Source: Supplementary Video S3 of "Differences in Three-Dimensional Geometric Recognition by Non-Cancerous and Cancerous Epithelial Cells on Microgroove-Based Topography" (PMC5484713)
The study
The authors film non-cancerous and cancerous human epithelial cell lines, mainly breast and prostate, on microgrooves moulded in the silicone PDMS. They measure speed and persistence on flat areas and at the groove walls to test how three-dimensional geometry affects cell migration.

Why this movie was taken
It shows one of the cancerous lines, MCF-7 (human breast cancer epithelial cells), untreated as far as stated, for comparison with other lines on the same kind of structure. Grooves are 100 µm wide and 40 µm high, coated with fibronectin so that cells can attach. Single panel, transmitted light, no fluorescent marker, 10x magnification. Imaging followed 2 h of seeding, washing and 4 h in fresh medium. One frame every 5 min, 171 frames (about 855 min), played at 20 frames/s. There is no printed clock, scale bar or label; the long dark horizontal line is presumably the groove wall, but which side is the groove floor and which the top plateau is not marked.

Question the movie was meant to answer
How do MCF-7 cells move and change shape on the microgroove surface, and what do they do when they are at a wall?

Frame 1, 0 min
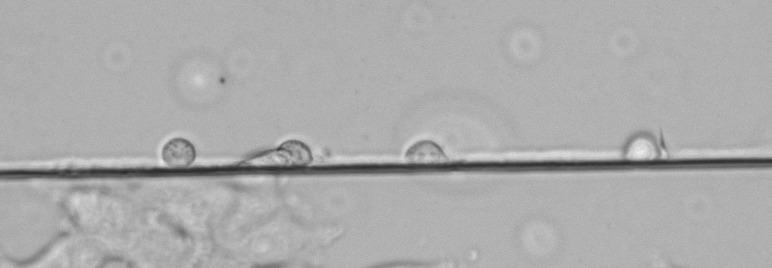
MCF-7 cells are luminal-type breast cancer cells that keep much of their epithelial character: in other work they express E-cadherin, grow as cohesive islands and migrate slowly as single cells. Here they should grip the adsorbed fibronectin through integrins, spread by actin-driven protrusion and move by coordinating adhesion with actomyosin contraction. A 40 µm wall, taller than a typical cell, offers a second adhesive surface at a steep angle. The experiment asks whether that geometry traps cells, guides them along its length or lets them cross.

About six hours after seeding began, the cells are in very different states of spreading. Along one side of the wall, several sit singly or in close contact. The first is nearly spherical and another is a dome flattened against the wall, so adhesion there has yet to produce much spreading. Between them, a rounded body adjoins a thin wedge tapering along the wall, either one cell's protrusion or a second, flatter cell overlapping it. The bright round cell farther along is also unspread; brightness alone cannot show whether it is mitotic, dying or loosely attached.

Across the wall, a group of cells has spread into a broad, flat, contacting patch. Its blur suggests a different height from the sharply focused wall cells, though which level is the groove floor remains uncertain. Movement cannot yet be judged.

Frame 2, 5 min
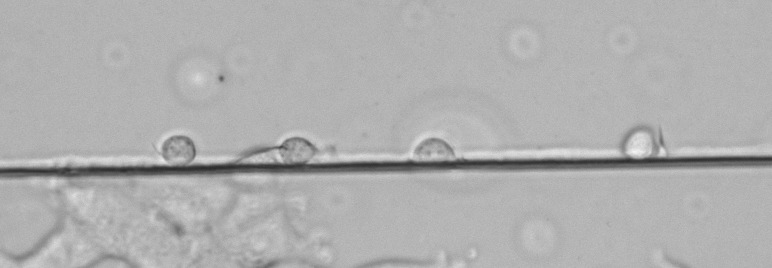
The wall cells are already active, though to different degrees. The dome-shaped cell has shifted along the wall by roughly a quarter of its width relative to fixed marks, keeping its broad contact. That is quick for an MCF-7 cell, and it probably combines contraction with making and releasing adhesions; a change of shape over a fixed contact could explain part of it, so one interval does not establish migration.

The rounded body beside the wedge is now more lens-shaped, with a pointed far end and a thin, sharp strand toward the wedge. This could be a tensed protrusion or the edge of a neighbouring cell. The near-spherical cell stays put but shows a fine projection, perhaps a filopodium or retraction fibre. The bright cell is essentially unchanged.

Across the wall, the spread group has remodelled its margin: a pointed extension has withdrawn and small rounded lobes now line that side, consistent with rapid actin turnover in ruffles or blebs rather than displacement of the whole group.

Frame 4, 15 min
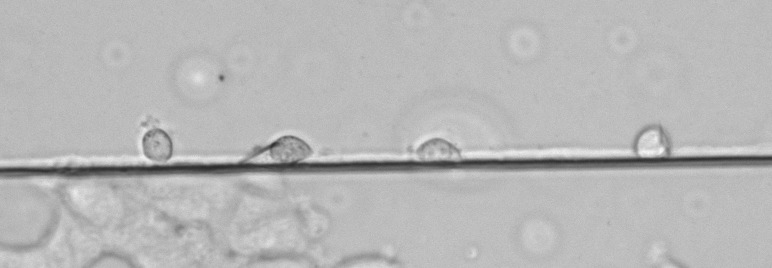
The round wall cell is moving far faster than MCF-7 cells usually crawl. It shifted almost one diameter along the wall, away from the wedge, within five minutes, then stopped, moved slightly back, became oval and drew away from the wall edge. It now bears a cluster of small lobes on its outer side, probably blebs or ruffles probing the flat surface. With so little spreading, weak adhesion may let it roll or be pulled by unseen tethers; blebbing propulsion is possible but unproven.

The lens-shaped cell moved its body toward the wedge late in the interval, while the wedge tip stayed nearly fixed. That favours a protrusion anchored by adhesions and shortened by actomyosin. The dome-shaped cell crept only slightly, so its earlier shift was not sustained.

The bright cell is not inert: it first held its place, then moved about half a diameter, meeting the adjacent spike. Across the wall, ruffle-like ridges appeared briefly, and the small marginal lobes gave way to a broader one, while a nearby thin edge withdrew.

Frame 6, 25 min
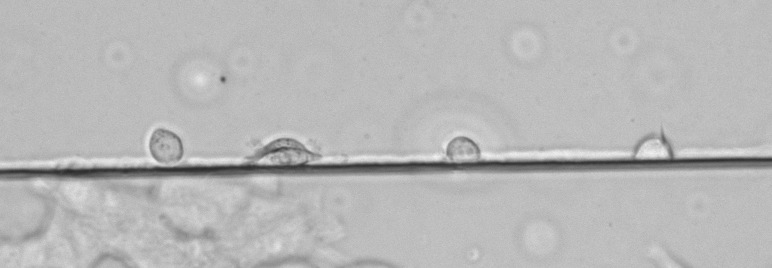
The wall cells are moving by different means. The dome-shaped cell resumes its run along the wall: its rear withdraws farther than its front advances, carrying it about half its width in the first five minutes before it slows. It ends narrower and rounder, as expected if actomyosin contraction detaches the rear faster than new adhesions spread the front. This strengthens the case for true, but intermittent, migration.

The lens-shaped cell becomes a two-pointed spindle along the wall, with small ruffles at both shoulders. A dark arch now spans the whole lower body, favouring a flat cell draped over another, though a folded single cell remains possible.

The round cell replaces its lobes with one brief point, then drifts back toward the spindle, showing little persistence. The bright cell steadily loses height and broadens slightly, probably spreading on the wall or partly slipping past its edge; the neighbouring spike stays fixed. Across the wall, the group's broad lobe gives way to a thin, ruffled fringe. No cell has visibly crossed.

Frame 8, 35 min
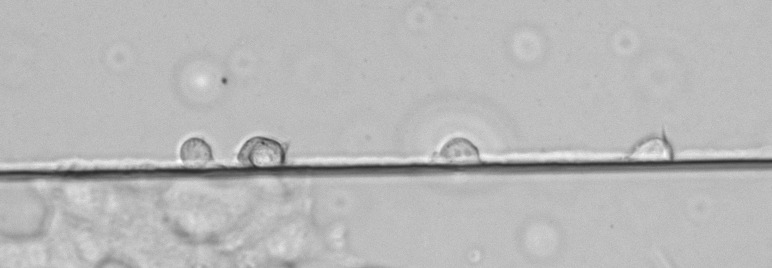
The spindle has contracted abruptly. It stayed stretched along the wall until late in the interval, then shortened by about a third within five minutes. Its far end withdrew a long way while the end nearest the round cell advanced, leaving a small spike on the trailing side. Stored actomyosin tension probably pulled it in once the rear adhesions released. A sharply outlined round body now sits inside an outer crescent, strengthening the two-cell reading. One cell may be wrapping another, but engulfment cannot be claimed and a folded single cell remains possible.

The round cell returned to the wall and travelled steadily toward this pair, about half a diameter per frame, then put out a low foot in that direction. This corrects my remark on its poor persistence; the foot suggests adhesion-based crawling more than rolling.

The dome-shaped cell stalls and broadens at its base, with a small marginal lobe. The bright cell becomes a wedge, extending away from its fixed, spike-bearing side, which favours spreading along the wall over slipping.

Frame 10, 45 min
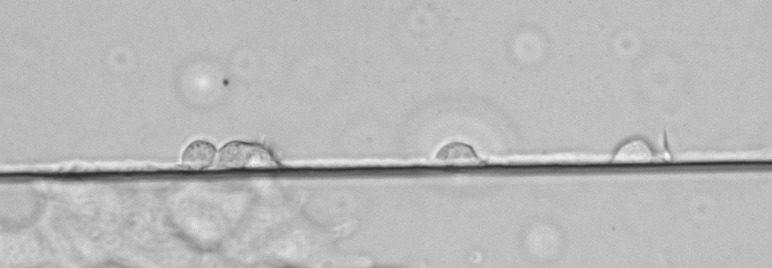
The round cell and the pair have met, each covering part of the gap: by 40 min the round cell had widened on low feet and touched the pair's advancing near lobe. The contact then moved back as the round cell retreated while the lobe kept coming. The lobe may be pushing it, or the cell may be showing contact inhibition of locomotion. They remain touching at a sharp notch, but an E-cadherin junction cannot be seen.

The pair lengthens along the wall as its inner round outline fades, with fine projections on the far shoulder. An overlapping cell may be sliding off its neighbour, or a folded single cell opening, so the two-cell reading is weaker.

The bright cell completes a clear crawling step: its front advances, its rear releases by about half a cell width before 40 min, then it settles into a broader dome. The spike stays behind, so it is not the cell's own fixed side, as I implied, though it could be residue left there.

The dome-shaped cell only flattens slightly. Across the wall, the group extends a thin, pointed margin.

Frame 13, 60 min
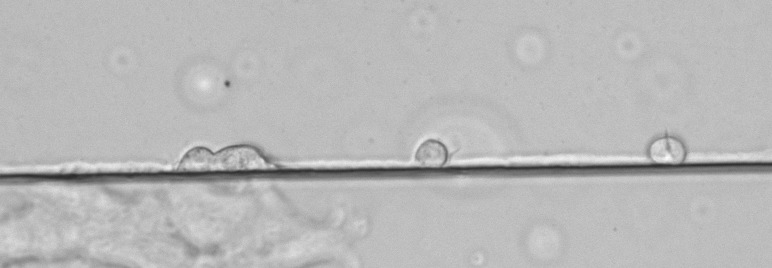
The wall cells show two opposite responses: the touching pair is settling into a stable contact, while both single cells round up and move. The round cell lowers and widens its base against its neighbour. Their notch shifts slightly and returns, and the seam fades by 60 min. Twenty minutes of contact without separation favours adhesion, probably through E-cadherin, over contact inhibition of locomotion. An inner round outline reappears in the neighbour at 50 min and then fades, so the cell count there remains unsettled.

The dome-shaped cell holds its place until 50 min, then contracts into a sphere displaced toward the pair by most of its new diameter. A thin strand on its rear at 60 min is probably a retraction fibre, consistent with actomyosin breaking weak adhesions.

The bright cell reverses, crawls steadily back over the fixed spike and rounds. Such mobility argues against death; early mitosis is possible, but unproven.

Across the wall, the group's pointed margin withdraws and rounded lobes re-form. No crossing is visible.

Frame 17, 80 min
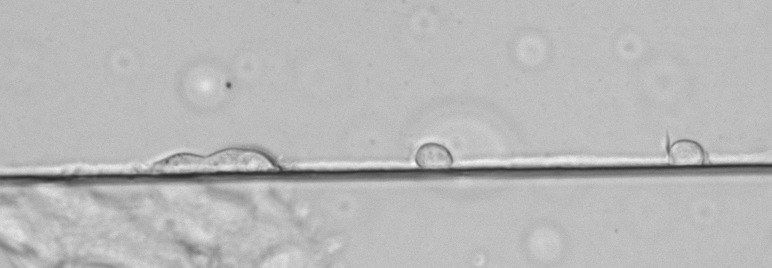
The round cell now spreads steadily along the wall, moving away from its partner without letting go of it. Its free edge advances by more than half its 60-min width, fastest after 65 min, and it thins from a dome to a wedge with fine projections ahead. Integrin-supported actin protrusion probably drives this, with protrusion suppressed at the contact. The notch follows only slightly, so the touching cells lengthen without parting. The neighbour's inner round outline returns sharply at 70 min, then fades again.

The dome-shaped cell tries to spread and fails: its strand disappears, its base widens and puts out a sloping foot by 75 min, then it contracts back into a ball almost in place. New adhesions probably could not hold the tension.

The bright cell keeps going the same way, about half a diameter in 20 min, putting out a small foot on its leading side at 75 min before settling as a dome past the fixed spike. Its glow fades and its outline sharpens by 80 min, so it has probably come down from higher on the wall. Height then explains much of its early brightness, and reattaching undivided makes early mitosis unlikely.

Across the wall, the group's margin withdraws abruptly by 70 min, then partly regrows small lobes. No crossing is visible.

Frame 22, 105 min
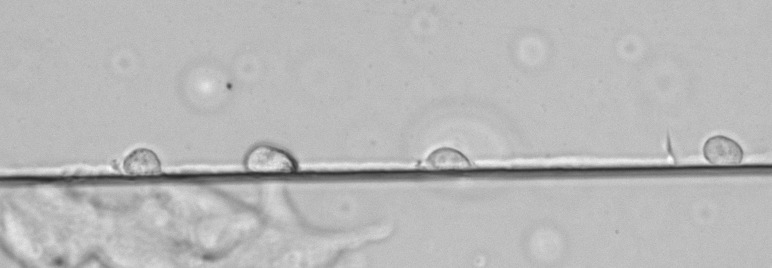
The touching cells have pulled apart, so my reading of a stable E-cadherin contact was too strong. The former round cell keeps advancing outward until only a thin bridge links them at 90 min. By 95 min the bridge is gone and both have shortened, the round cell into a sphere. Opposing actomyosin tension probably broke a weak junction, consistent with delayed contact inhibition of locomotion. The neighbour withdraws its near side while its far edge stays anchored; the round cell is flattening again by 105 min.

Both single cells then step away from the pair. The dome-shaped cell first stretches in both directions, reaching a low process back toward the pair by 95 min; after 100 min that side releases and the cell shifts by about a quarter of its width, leaving a speck behind. The bright cell detaches from the spike after 95 min and travels about one diameter, rounding as it goes.

Across the wall, the group consolidates its lobes into a long pointed protrusion beside a strut reaching toward the wall. The smooth concave margin between them suggests tension between anchored points. No crossing is visible.

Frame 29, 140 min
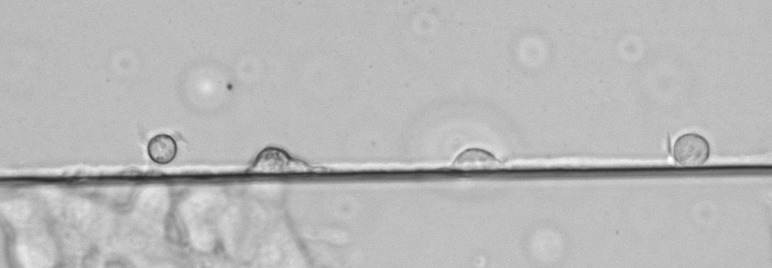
The former round cell, flattening at 105 min, rounds up instead and sits as a full sphere at the wall from 115 to 135 min. It then abruptly becomes smaller and more sharply outlined, lifting from the wall edge with fine projections at its sides and low material left at the wall. Failed adhesion with retraction fibres is one explanation; mitotic rounding followed by division is another, but no second daughter is clearly visible.

Its former partner holds a two-lobed shape until 120 min, then draws up into a dome and extends a thin foot away from it. The dome-shaped cell repeats its crawling cycle, releasing its rear to gain about half a width by 120 min, then re-spreading. The bright cell stretches outward to a point tethered off the wall, then recoils about one diameter toward the fixed spike, probably under actomyosin tension.

Across the wall, the group's long protrusion collapses between 130 and 135 min, leaving faint strands. No crossing is visible.

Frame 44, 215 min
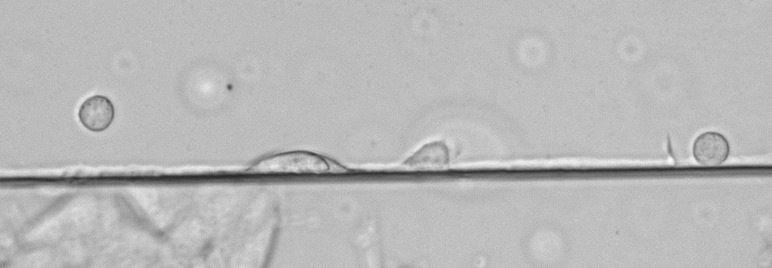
Two cells now leave the wall for the flat surface, so the wall does not hold these MCF-7 cells permanently. The former round cell departs between 150 and 165 min and remains away, drifting slowly. Its short projections keep changing direction, probably transient actin protrusions that form adhesions too weak to spread the body. The bright cell instead makes an excursion: it becomes angular off the wall at 180 min, rounds up, then returns by 200 min.

The low material where the first cell stood compacts by 165 min, then spreads along the wall by 180 min. Passive residue now seems less likely than a thin living cell or edge, but a daughter cell remains unproven.

The dome-shaped cell reverses toward the former partner, extending a low front by 200 min and then releasing its rear. The partner flattens and lengthens toward it, while its inner round outline recurs, keeping two overlapping cells possible.

Across the wall, the group's margin retracts and straightens, probably under tension. No crossing is visible.

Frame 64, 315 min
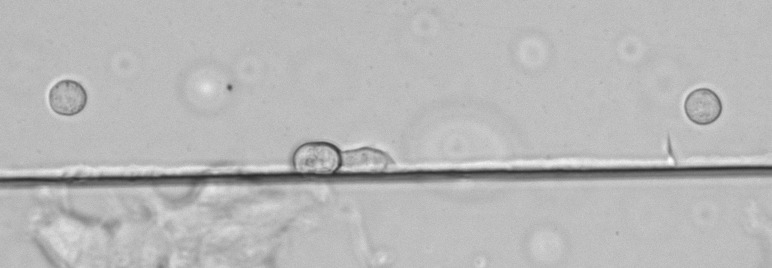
The two central wall cells come together again, and contact changes both. The dome-shaped cell crawls toward the former partner and touches it by 280 min. The partner pulls in its long tails and, by 315 min, is a compact body about half its earlier length with a sharp rim, beside the flatter newcomer. Strong actomyosin contraction probably drives this; mitotic rounding is possible, but no division is visible.

The bright cell crawls past the spike by 280 min, then turns back and leaves the wall again, ending rounded about a diameter from it. The former round cell stays away, extending ragged projections from opposite ends at 250 min and in other directions later, with little net travel.

Across the wall, the group's straight margins give way to a lobed cluster. Beside it, a blurred low arch rises over the wall edge at 265 min, then fades by 315 min as a curved outline appears on the group's side. A group cell may have reached over the edge and withdrawn, or the earlier low material may be moving across; a completed crossing is unproven.

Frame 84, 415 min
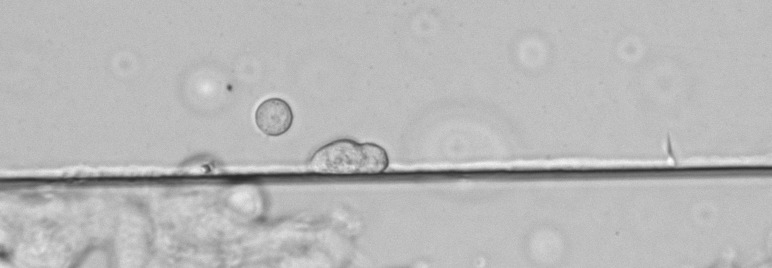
The former round cell now travels persistently, back toward the central pair. It covers more than five diameters, fast until 350 min, slow until 380 min and fast again after 400 min. At 400 min it is angular with three ragged projections, all gone by 415 min, so short-lived actin protrusions probably pull it between weak adhesions. From 315 to 330 min the bright cell moves about one and a half diameters the same way, as does the round cell, and it leaves view by 340 min. Fluid drift or rolling of barely attached cells could contribute to that stretch, though the two cells did not move in step before it. Single MCF-7 cells on fibronectin are nearly immobile in other work (PMC8584475), so this run is unusual.

The central cells tighten their contact. The newcomer draws in its tail and presses against its partner until 380 min, while the partner loses its dark rim and re-spreads without dividing, weakening mitotic rounding.

Across the wall, the group spreads forward along it. A broad lobe facing the low arch at 365 min merges into this front by 375–385 min. A neighbouring cell then rounds up brightly at the margin by 395 min, draws close to the edge, and shows a fine line across it at 415 min, probably mitotic rounding. The arch stays behind with changing fine strands, suggesting a separate cell or extension; crossing remains unproven.

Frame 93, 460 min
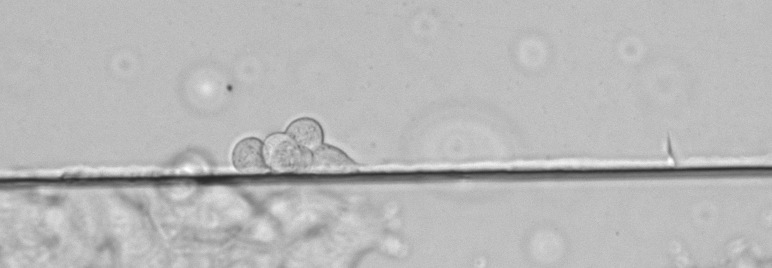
The scattered wall cells now gather into one tight cluster, as expected of MCF-7 cells that retain cell-cell adhesion. The former round cell returns to the wall by 440 min, showing only a brief lobe toward the pair at 430 min, while the pair crawls to meet it; they touch at 450 min.

By 460 min, at least five outlines overlap where three cells were expected, the pair's larger body having grown a second shoulder before separating into rounded bodies. The recurring inner outline favours stacked cells pulling apart. Division is possible, but no cleavage furrow is visible there. The former round cell is probably the outer one, pushed back about half a diameter. The cell at the opposite end re-spreads into a thin wedge along the wall.

Across the wall, the rounded group cell probably divides: it becomes two separate bright lobes by 420–425 min, which flatten back into the group by 435–440 min. The group then fills its gap beside the edge and advances, probably by collective protrusion. The low arch balls up into a rounded body by 455 min and straddles the edge at 460 min, the best crossing candidate so far, though defocus could exaggerate its span.

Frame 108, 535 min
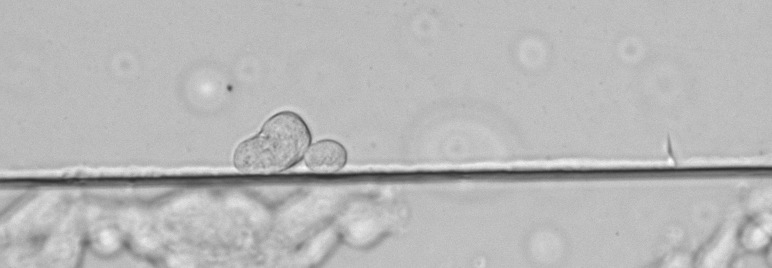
Cells in the wall cluster probably divide, and the cluster then compacts into a small, spheroid-like aggregate, as cohesive MCF-7 cells do in other work when E-cadherin and cortical tension enlarge their contacts. The upper sphere, still single at 475 min, is two overlapping bodies at 480 min and two adjoining spheres at 485 min, each about three-quarters of its diameter. The outer sphere is likewise replaced by two smaller ones between 480 and 485 min. Near-halving of volume within one or two frames favours mitosis, though no furrow is resolved and hidden neighbours could have emerged. By 510 min most inner outlines have faded beneath one smooth rim.

The end cell's long, hooked tail is gone by 490 min and its body then rounds, consistent with release of its last adhesions. With its grip loosened, the cluster shifts away from that end, stands clear of the wall edge around 510–520 min, then returns and settles. This round end cell stays outside the merged mass, touching it only narrowly.

Across the wall, the straddling body sinks back to the group's side by 510 min, so my crossing candidate failed. Two group cells round up brightly from 480 min and are re-spreading by 535 min; division there is unresolved. Other spread cells enter farther along.

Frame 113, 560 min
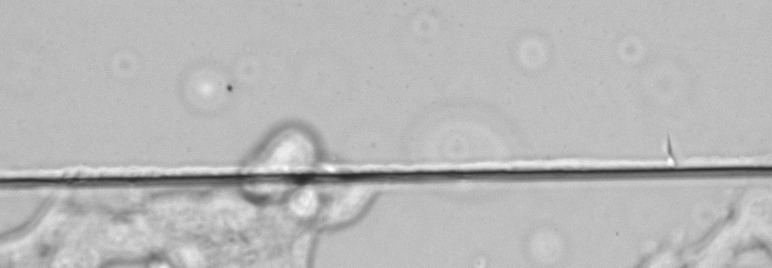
The wall cluster rises and begins to go over the edge, its small cell reaching the group's side first. At 540 min the cluster is lifting, its larger mass held to the wall by a narrow stalk. The small cell loses focus by 545 min and the rest by 550 min, while fixed surface marks stay sharp, so the cells changed height. Because the blurred mass still lies over the sharp surface, it must have risen, favouring this side as the groove floor and the group's side as the plateau.

The group pushes a broad front to the edge by 550 min. The small cell straddles the edge at 555 min and lies against the group at 560 min, while the larger mass still spans it. Scaling a 40 µm wall this fast is unusual: in other work small MCF-7 clusters on plastic were immobile (PMC8584475). Group cells may pull the cluster up through adhesive protrusions and actomyosin, perhaps holding it by E-cadherin, but no tether is visible. Fluid lift of a barely attached mass is an equally open explanation.

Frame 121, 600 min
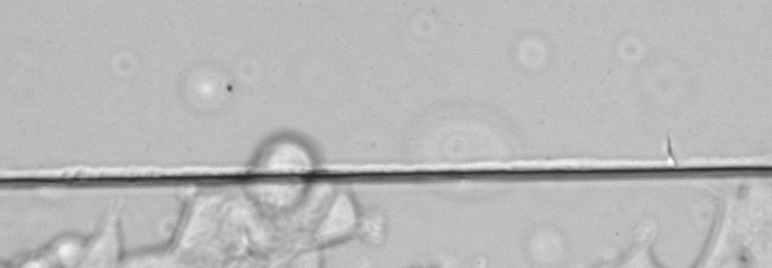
The wall cluster stalls astride the edge and compacts, probably because cohesion and cortical tension now outweigh further climbing. The small cell moves back toward the edge by 565 min and is indistinguishable within the larger mass by 575 min, so its reach to the group's side does not last. The mass narrows to a nearly spherical body by 600 min, slightly farther over the group's side. It stays blurred, so it keeps its height, but has not spread there, though the group remains beneath it.

The group's front meanwhile withdraws from the edge on one flank, leaving concave margins between pointed attachments, as expected when actomyosin pulls between adhesions. On the other flank, a lobe becomes triangular with a small ruffled tip.

A group cell farther along very probably divides. It rounds up by 570 min, is two-lobed with a cleft at 585 min, and is two separate bright bodies at 590 min, which then flatten unequally. Cells pull out of the sheet to divide and rejoin it within about half an hour. The spread cells at the opposite end re-form a pointed protrusion and a broad front toward the wall.

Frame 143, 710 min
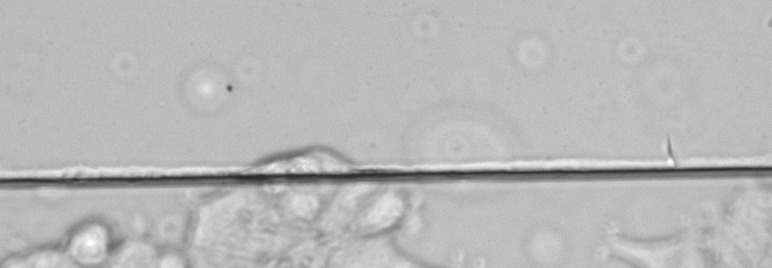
The wall cluster stops holding itself as a ball and spreads across the edge, so adhesion now outweighs the cohesion that kept it compact. It becomes irregular at 620 min, then stretches by 635 min into a body pinched at the edge, with one lobe leaning over the open side. That lobe shrinks by 655 min as a broad rounded lobe extends over the group. A pointed foot grips the wall, and small blebs or ruffles appear at 690 min. By 710 min the open-side part is a low sheet along the wall, about one and a half times its 600-min width, and it is coming back toward focus after 700 min, so it is probably spreading down the wall. The other lobe's outline is fading into the group. The cluster is probably merging with the group through E-cadherin contacts, but part remains behind: this is straddling, not a finished crossing.

The group extends a thin front along the edge until 690 min, then partly withdraws. Farther along, two small adjoining spheres stand side by side at 615–620 min, another good division candidate. A pointed neighbour gives up its spread shape between 695 and 710 min: its body swells into a bright ball as its tip withdraws, probably mitotic rounding.

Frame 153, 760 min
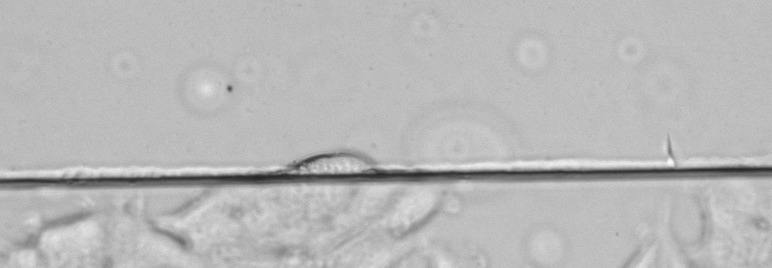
The part of the cluster left on the open side is crawling along the wall as a compact body instead of following the rest over the edge. Its rear withdraws mainly before 735 min, while its front advances more slowly until about 745 min, shifting it by roughly a quarter of its width and shortening it. Its outline sharpens by 750–760 min toward the level of the fixed surface marks, so it has probably also come back down the wall. At 735 min its free margin draws up into a peak, then extends a small, forked protrusion over the flat surface. This is gone by 760 min, so the actin-driven probe probably formed no lasting adhesion. Fine parallel striations now cross the body; they may be membrane folds from contraction.

The crossed lobe can no longer be told apart from the group, so part of the cluster has probably integrated there while a separate cell or connected remnant stays behind. The group flattens into a broader sheet with elongated margins and pointed attachments, as increased spreading would produce. The rounded cell farther along narrows and shows two bright bodies at 720 min, then re-spreads by 730 min; division is likely, though separate daughters cannot be followed within the sheet.

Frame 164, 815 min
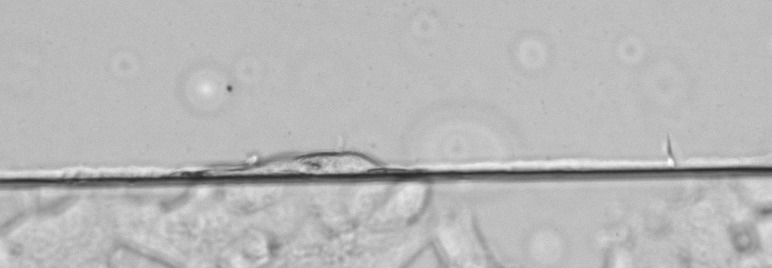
The remaining wall cell switches from compact crawling to spreading, turning the wall into a track for a long, thin extension. It broadens slightly at its base by 780 min, with small blebs or ruffles at its two shoulders, then extends rapidly: by 790 min a low process reaches nearly a full body width along the wall, while the opposite end stays in place. The process holds until about 805 min and lengthens only a little by 815 min. Actin protrusion stabilised by integrin adhesion to fibronectin probably drives this. The striations disappear as the body stretches, supporting my reading of membrane folds, which would supply surface area for spreading. A second outline inside the body and dark patches near the tip leave room for another thin cell, or a group cell reaching over the edge.

Across the wall, the group closes an internal gap and flattens into a more continuous sheet, as cohesive MCF-7 cells would. A spread neighbour extends toward the wall after 780 min. No crossing is visible.

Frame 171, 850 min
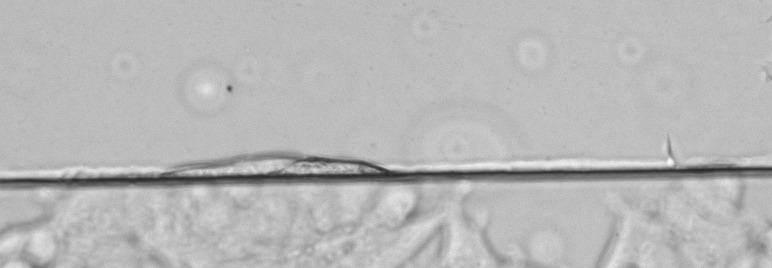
The remaining wall material finishes flattening, and a new reach over the edge begins elsewhere. The thin process fills out into the low body behind it while both ends barely move, so cytoplasm probably flows into an extension already anchored by integrins. Small surface projections come and go until about 840 min. By 850 min two smooth outlines overlap, which strengthens the reading of two thin cells sharing the wall, although a folded cell is still possible.

Across the wall, beyond the fixed spike, group cells remodel quickly. Neighbours pull apart around a rounded gap that widens by 830 min and opens onto bare surface by 835 min, as expected when tension breaks weak contacts. A broad lobe of the cell bordering the gap reaches the edge by 835–840 min. A slight bump then appears opposite it and becomes a thin, dark profile along the wall by 850 min. A group cell is probably extending a lamella over the edge, with actin protrusion leading and its body still behind; a completed crossing is not shown.

Over the movie, these MCF-7 cells followed, left and straddled the wall. It guided them without strictly confining them.

